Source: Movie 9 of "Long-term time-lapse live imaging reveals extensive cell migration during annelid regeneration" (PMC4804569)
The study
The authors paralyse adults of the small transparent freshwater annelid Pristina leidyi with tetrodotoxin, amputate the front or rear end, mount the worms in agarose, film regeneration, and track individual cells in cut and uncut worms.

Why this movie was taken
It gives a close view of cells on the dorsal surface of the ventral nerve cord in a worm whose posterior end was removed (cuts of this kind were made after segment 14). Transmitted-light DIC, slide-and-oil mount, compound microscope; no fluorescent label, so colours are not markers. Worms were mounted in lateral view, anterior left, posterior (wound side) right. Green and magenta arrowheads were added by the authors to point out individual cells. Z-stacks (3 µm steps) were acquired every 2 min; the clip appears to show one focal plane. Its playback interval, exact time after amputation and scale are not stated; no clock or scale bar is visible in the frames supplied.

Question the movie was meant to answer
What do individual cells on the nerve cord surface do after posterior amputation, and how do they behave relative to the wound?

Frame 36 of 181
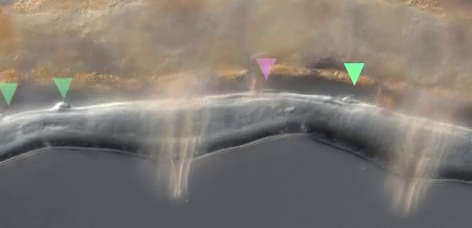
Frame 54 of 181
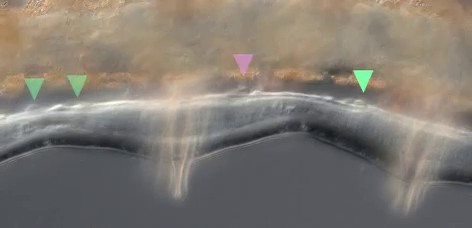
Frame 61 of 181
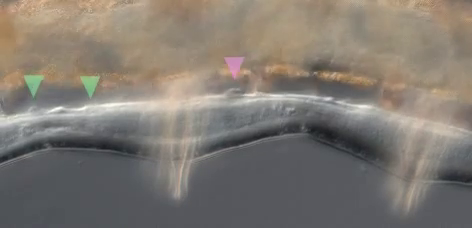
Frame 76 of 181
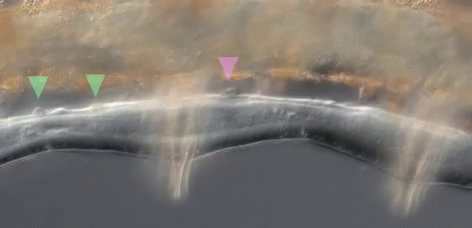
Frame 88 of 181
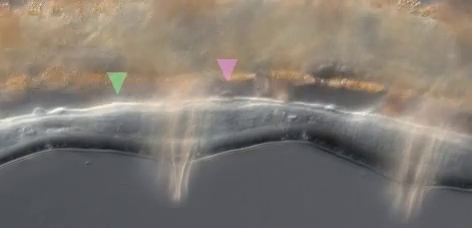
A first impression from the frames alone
The shared halting place may be the free end of a long strand lying on the cord. Seen: from about frame 26 to 98 the bright body is continuous with a thin bright line running forward along the cord, and the outline steps down just behind it. Around frames 119-139 this line looks doubled and strip-like. By frames 175-181 a long thin strip ends at the same place in a tip lifted off the cord. Inference: the 'resident cell' may be the posterior end of a long process, fibre, peritoneal flap or chain of flattened cells. Cells would run along it and slow where the track ends or steps down. This explains the fixed position, the bump-to-flat changes and the repeated stops. Some flagged cells lie beyond it, so it would be a step in the track, not a barrier. The notes treat it as a compact cell.

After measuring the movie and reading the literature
"Stationary cell" may be a line's rear end
In one worm filmed after its tail was cut, a spot on the nerve cord that the authors call a cell staying in place is where a thin line about 50 µm long ends; three of three marked cells that reached it from the front with time left in the film slowed or stopped there, but only one was seen to go on, and longer stops occurred elsewhere.

What could not be tested comes first. Whether the line and the spot are one object, what tissue it is, and whether it slows cells all need z-stacks, labels or further worms. The films supplied give one worm and one focal plane.

Cells that may be annelid stem cells ('sliders') crawl along the upper surface of the nerve cord after the tail is cut. The first reader proposed that a fixed bright spot on this path is the free end of a long strand.

The appearance is real. The spot keeps its place on the cord in 6 of 6 time blocks over 6 h (the search was limited to a 37-px window). A bright line about 50 µm long leads into it from the front, and the surface steps down behind it. This holds in frames 107-130, when marked sliders are 49 px or more away. In frames 129-139 and 175-181, which the reader relied on, sliders lie on the line or at its end. One result goes against a separate strand: the two-line pattern is as frequent just behind the end as in front of it.

The halting part is mixed. Three of three marked sliders that reached the end from the front with time left slowed or stopped there. One crossed at about half speed, its arrow holding for 7 frames, and went on; one arrow ended there; one was still there when the film was nearly over. Against this, the one cell moving forward left without a clear pause, pooled arrow speed shows no minimum at the end, and arrows stay as long or longer at three other places. So it is a place of pausing in this film, not a unique one, and the cause is unknown.

In Movie 8, the same recording, 3 of 3 segments judged have a fixed feature 8-20 µm behind the cuticle kink, but only one has a clear free end. That is a hint of segmental anatomy, no more.

The paper shows this site in Fig. 7d, where a grey arrowhead marks a 'third cell' that stays in place. Sliders measure 6-16 µm. The line is visible there but not mentioned in the passages read. A resident cell at this position would be ordinary: neoblasts rest at septa along the cord in Enchytraeus japonensis.

My judgement: a fixed flattened structure with a free end, about 50%; a compact resident cell at the edge of normal layering, about 40%; optics, about 10%. What is left as new is the line and the small tally of pauses, in one worm.

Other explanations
(1) A compact resident cell at the edge of normal cord layering, as in the source paper's Fig. 7d; about 40%. For: lump at the tip, layering on both sides of the end, authors' label. Against: in medians the bright line runs into it unbroken; sliders are 6-16 µm, against about 50 µm for the line. It would also explain sliders slowing there. Variant: a resting septal neoblast, as known at septa in Enchytraeus japonensis; no septum or marker verified here.
(2) Optical effect of cord curvature or focus; about 10%. For: DIC, bending at this site, focus shifts. Against: the end stays in place in 6 of 6 time blocks and a dark gap lies beneath it.
(3) Sliders stretched or lined up; does not explain frames 107-130, but accounts for part of the appearance in 129-139 and 175-181.

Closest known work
Nearest: PMC4804569 (opened, passages and Figs 4 and 7), the source: same object, called a stationary cell. Left as new: the line leading into it, and the tally of 3 of 3 arriving sliders slowing or stopping there, both in this one worm. PMC3353931 (opened, passages): a pair of neoblasts on intersegmental septa along the cord in Enchytraeus japonensis, absent from the eight front segments; similar position, other species, fixed stained tissue, no strand. PMC11014941 (opened, passages): Pristina cell atlas; nothing on a cord strand in them. Searches on cord sheath, peritoneum and muscle strands gave nothing specific; they cover only open papers' titles and abstracts.

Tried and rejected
Whole-field drift correction was not enough because the worm bends; local straightening was used and is poor in parts of frames 88-107. Two-peak counting does not separate strand from cord layering. Pooled arrow speed gave no minimum at the end: 2.09 px/frame at 320-340, 1.24 at 340-360, 0.28 at 20-40, 0.94 at 220-240. The slow-slider speed used a track guided by arrows, one cell. Movies 3 and 10 could not be used. My first version called the halting weak from one slider; the arrow tracks already in hand show two more slowing or stopping there, now included.

